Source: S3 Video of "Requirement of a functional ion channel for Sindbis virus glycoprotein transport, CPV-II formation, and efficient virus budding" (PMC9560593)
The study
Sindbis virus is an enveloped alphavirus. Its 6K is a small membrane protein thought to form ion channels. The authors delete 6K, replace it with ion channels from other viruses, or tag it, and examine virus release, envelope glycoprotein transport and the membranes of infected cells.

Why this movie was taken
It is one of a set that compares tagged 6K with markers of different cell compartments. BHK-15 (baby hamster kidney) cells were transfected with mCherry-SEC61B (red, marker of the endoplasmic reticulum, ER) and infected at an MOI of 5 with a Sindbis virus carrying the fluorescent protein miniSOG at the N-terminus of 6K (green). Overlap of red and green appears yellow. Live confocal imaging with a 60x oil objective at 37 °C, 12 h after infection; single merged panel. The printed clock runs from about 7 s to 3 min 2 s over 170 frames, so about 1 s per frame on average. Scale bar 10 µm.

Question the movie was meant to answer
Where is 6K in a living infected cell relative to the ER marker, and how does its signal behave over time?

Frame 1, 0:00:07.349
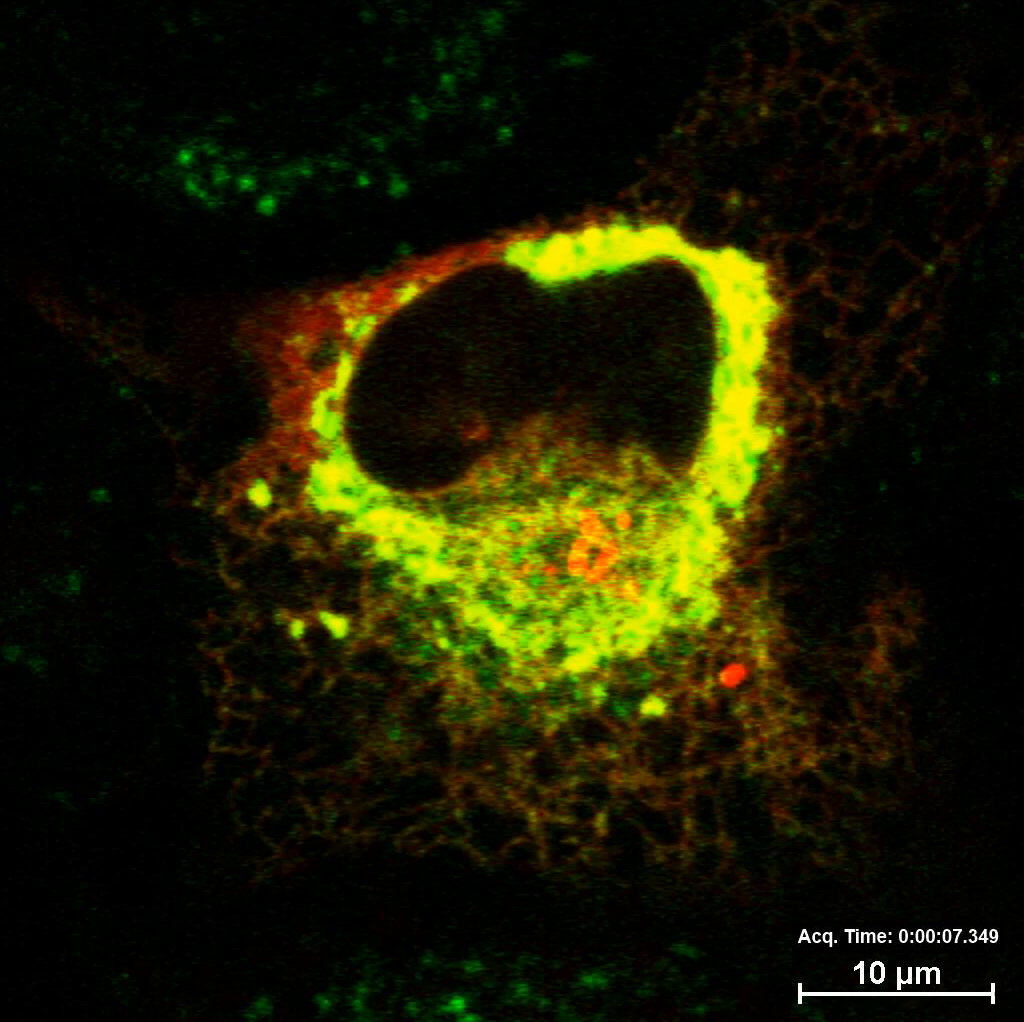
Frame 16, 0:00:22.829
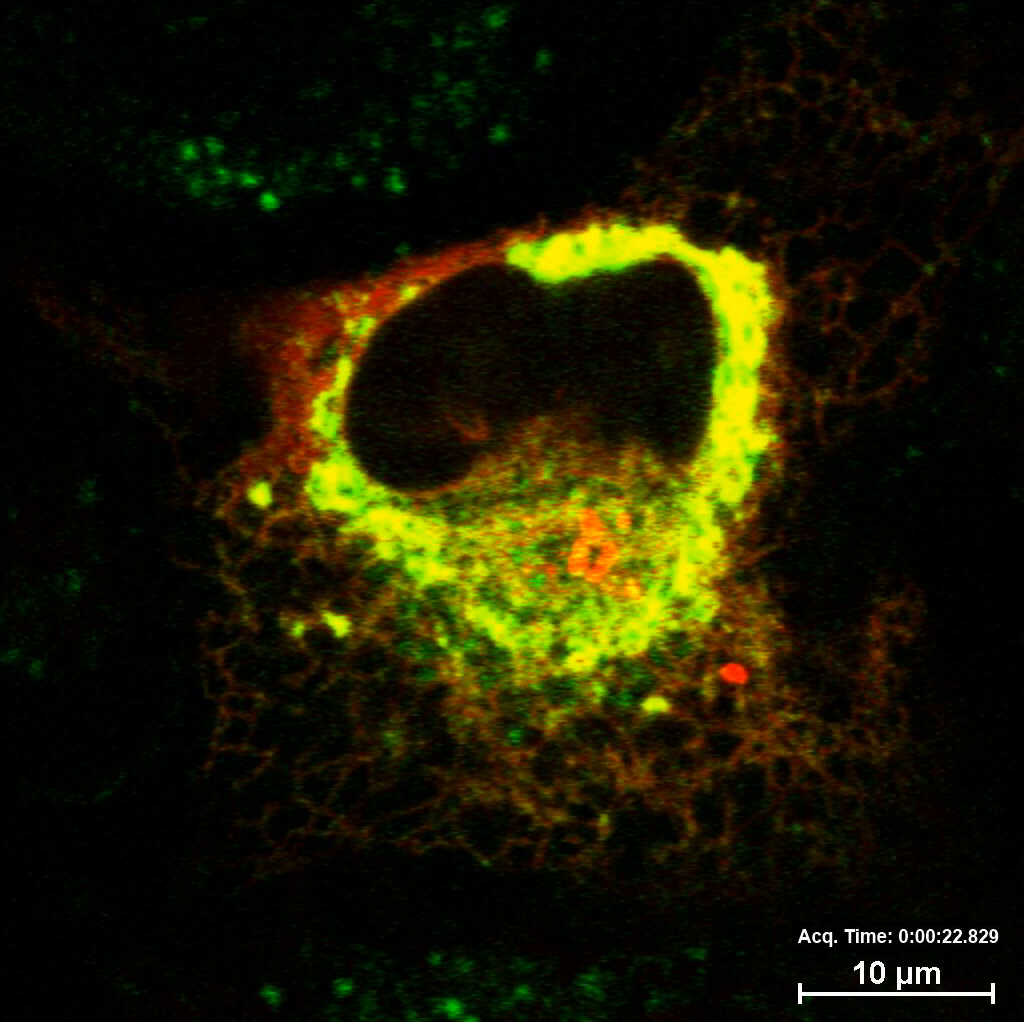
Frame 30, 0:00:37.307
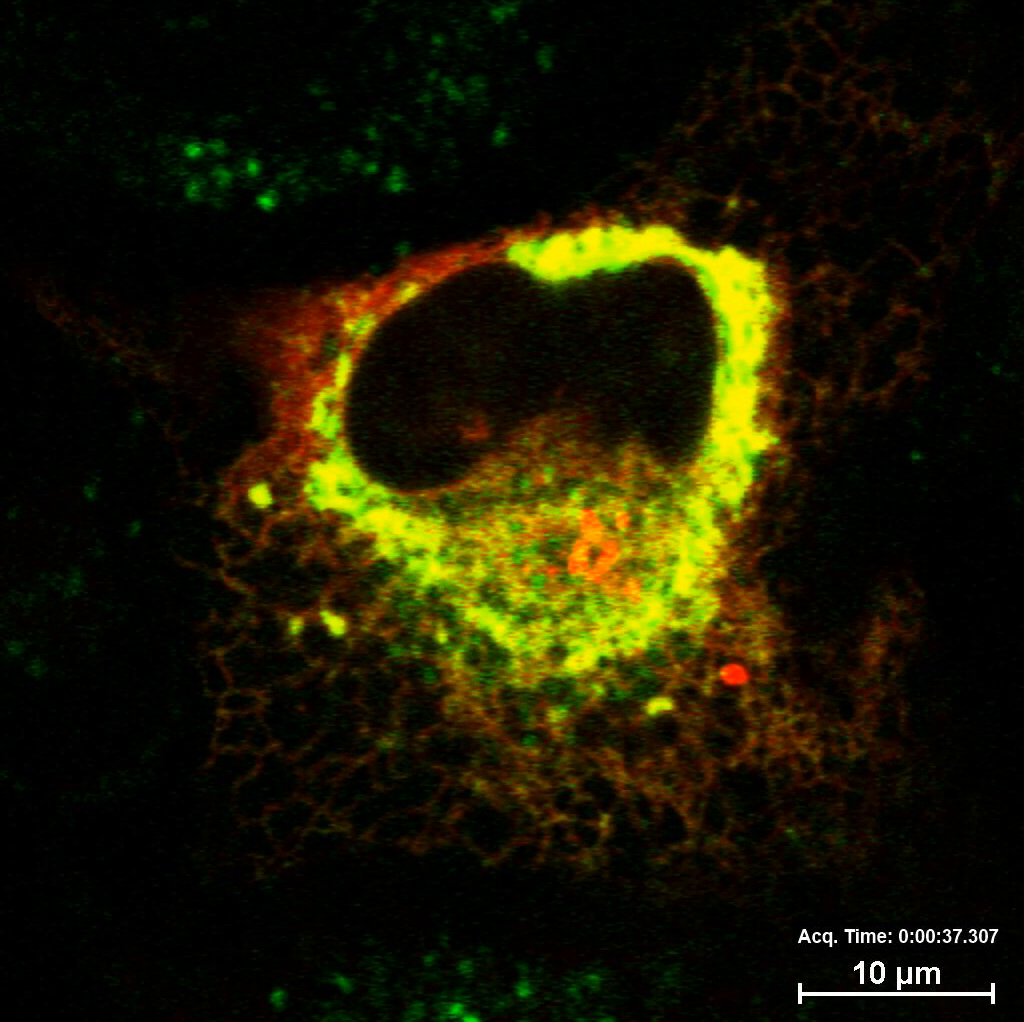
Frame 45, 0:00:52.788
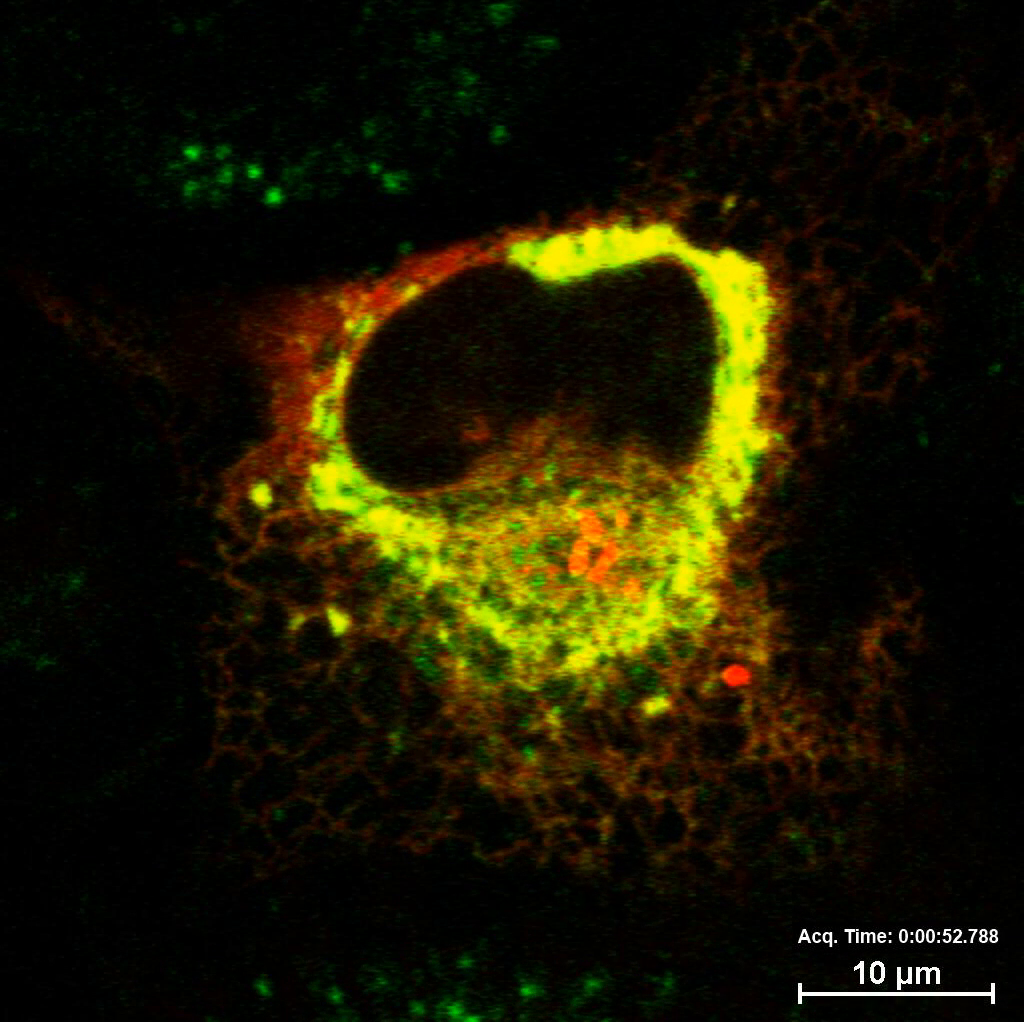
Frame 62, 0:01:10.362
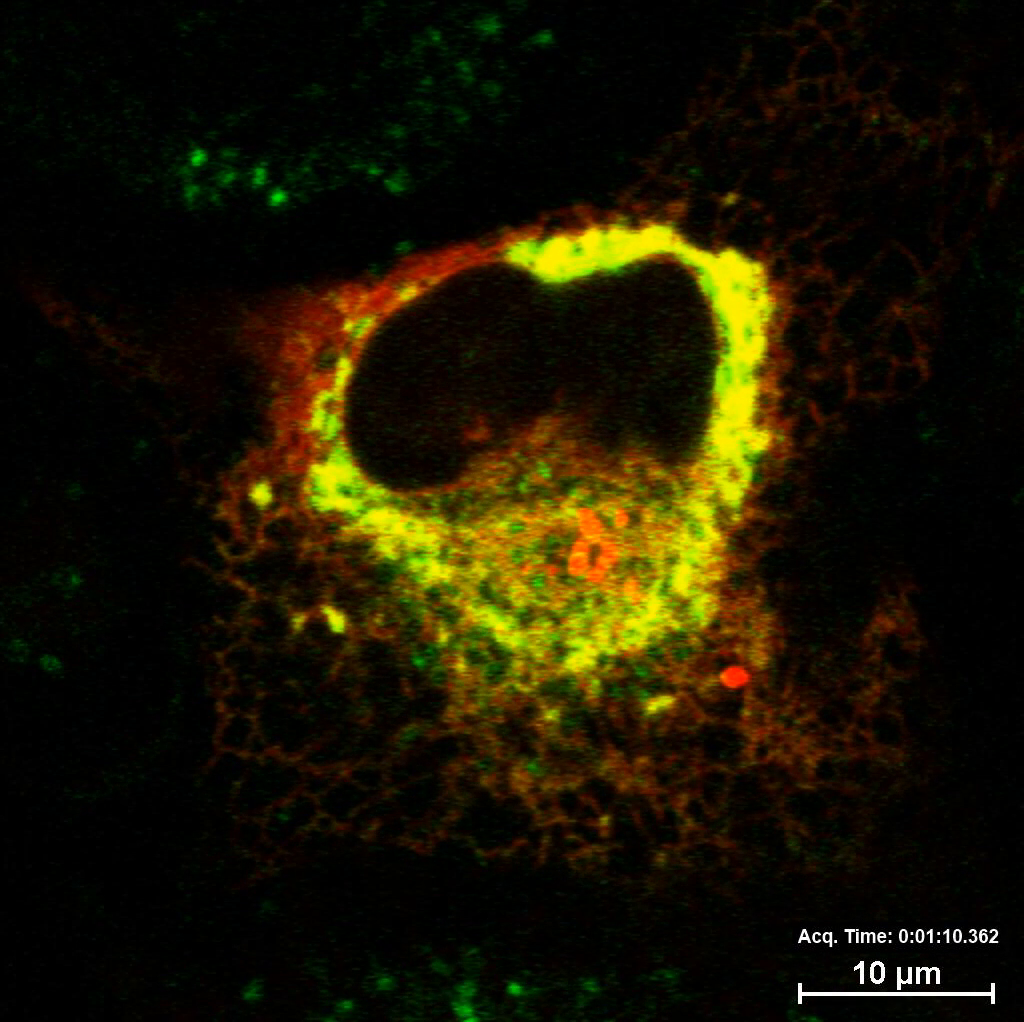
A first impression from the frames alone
Only the SEC61B-transfected cell shows a strong ER pattern of 6K, although MOI 5 should infect nearly every cell. Seen: the neighbours show discrete miniSOG-channel spots and faint haze but no bright perinuclear or reticular 6K; the one cell with mCherry-SEC61B has near-saturated ER 6K. Bleed-through from mCherry is an unlikely cause, because the most SEC61B-rich structures (rings, compact body, upper flank) are the weakest in 6K. Established: with random infection at MOI 5, under 1% of cells would receive no virus. Inference: the neighbours are infected but carry reporter virus that lost miniSOG, are at a different stage or a different focal height, or have already cleared 6K from the ER; or SEC61B overexpression and transfection make 6K accumulate in ER. The last possibility would make the ER localisation partly a product of the marker. One field chosen for a bright double-positive cell cannot decide.

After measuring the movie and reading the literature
Neighbouring cells show green spots, not ER 6K
Three neighbours of one bright cell show only weak green spots and no visible 6K network; the ER marker is unlikely to create that network, since it also appears in two marker-free cells, but what the spots are was not tested.

The claim needs three tests that these files cannot give: an infection stain on the neighbours, a mock-infected dish at the miniSOG settings, and many marker-positive and -negative cells. What follows is one field.

The observation holds. The single SEC61B cell (1 of 1) shows bright ER-pattern 6K; none of three partly visible neighbours does (0 of 3). Juxtanuclear green is 139 display units, against 5-12 in the neighbours, which show spots on a patchy haze and no red. The haze is not far below the thin lower lamella, so a dim network is not excluded.

Does SEC61B create the ER pattern? Probably not. Two of two marker-free cells in S6 show bright reticular 6K, and its green falls to 0.39 with red at 0.85, so it is not E2 bleed-through. One marker-free FLAG-6K cell in Fig 5A shows a nuclear rim and reticular cytoplasm, and a review reports Ross River virus 6K with endogenous calnexin. Against this, S5 and S7 cells without SEC61B show mainly spots, so only 2 of 4 SEC61B-free movies show an ER-like pattern. S6 is also electroporated and dual-tagged, not the same experiment. A marker effect on amount remains open.

What are the neighbours' spots? ER green falls to 0.41-0.56 in three minutes with stable red, so it is mostly a fading green fluorophore. Neighbour spot pixels keep 0.78-0.97 and haze 0.69-0.87, in 3 of 3 neighbours. Bleaching kinetics can separate probe from autofluorescence, so autofluorescence is a candidate, about even odds. Contrary results: tracked spots in the bottom neighbour fade to 0.54, like ER; in S5 neighbour spots fade to 0.60, no slower than those of the transfected cell; and S7 6K/E2 spots also fade slowly. The spots' identity is therefore untested.

Why would neighbours lack visible 6K at MOI 5? Wild-type virus makes nearly all cells E2-positive by 12 h, which supports the reader's surprise; the tagged virus is not plotted. Yet Fig 5A also has three nuclei without visible FLAG beside a positive cell at MOI 5, S4 has plasmid-positive cells almost without green, and another alphavirus shows large cell-to-cell differences in viral RNA and reporter. Low or late reporter expression plus choice of a double-bright field is sufficient, but inferred.

Fig 4C prints this field without comment on the neighbours. The useful residue is a caution: weak green puncta should not be read as 6K without an uninfected control. Interest is low.

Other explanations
1. SEC61B or transfection makes 6K accumulate in ER. For: 1 of 1 marker-positive cell bright, 0 of 3 negative; S5 and S7 without SEC61B show no clear ER network (0 of 1 cell each). Against: S6, 2 of 2 marker-free cells with bright reticular 6K, green falling to 0.39 while red stays 0.85, so not E2 bleed-through; but S6 is electroporated and dual-tagged. Fig 5A, 1 marker-free Huh-7.5 cell with rim and reticular FLAG-6K. A review reports Ross River virus 6K with endogenous calnexin. About 5% as cause of the pattern, 15% as contributor to amount.

2. Neighbours infected, 6K in vesicles or at another stage. For: S5 and S7 show 6K-channel spots; bottom-neighbour tracks and S5 neighbours fade as 6K might. Against: aggregate spots and haze fade less than ER here. About 25%.

3. Virus that lost miniSOG. Against: stated stable for five passages. Not tested. About 5%.

4. Focal height. For: neighbours are cut by the frame. Against: top neighbour shows a dark nucleus-like area ringed by spots; the other two cannot be judged. About 5%.

5. mCherry bleed-through makes the ER green. Against: green halves while red is stable. Under 3% as main source; up to about 0.25-0.3 of red is possible.

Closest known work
Nearest: PMC9560593 (opened in passages), the source; Fig 4C prints this field and Figs 4F and 5A show ER 6K without SEC61B. What is left as new is only the unremarked spots in 3 neighbours and their fading, with cause untested.

PMC12197650 (opened in passages): RRV 6K with calnexin by antibody, mainly ER. Same localisation without an overexpressed ER marker; different virus.

PMC8041203 (opened in passages): VEEV TC-83; viral RNA and GFP reporter vary greatly between cells of one culture. Same kind of heterogeneity; different virus and cells, MOI 0.1-1; infected fraction saturates by 12 h at MOI 1.

PMC9373304 (opened in passages): bleaching kinetics separate probe from slow-fading autofluorescence. Same logic; different probe, C. elegans.

PMC12163624 (abstract only): overexpressed ER marker causes ER stress in C. elegans neurons. PMC8224076 (abstract only): BHK-21 clones differ in chikungunya susceptibility.

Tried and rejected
Bleed-through as main source of ER green: rejected. Brightness-dependent fading: matched ER still halves. Single-spot tracking: noisy, and against the reading in the bottom neighbour, 0.54. First red-body box missed the structure, redone by tracking. S4 unusable for fading: background rises 0.3 to 4.9 while the cell stays level, suggesting per-frame scaling. Green-only spots in the SEC61B cell as internal control: ratios 0.2-4.7, unusable. Searches for transfection effects and Sindbis heterogeneity gave no direct match.

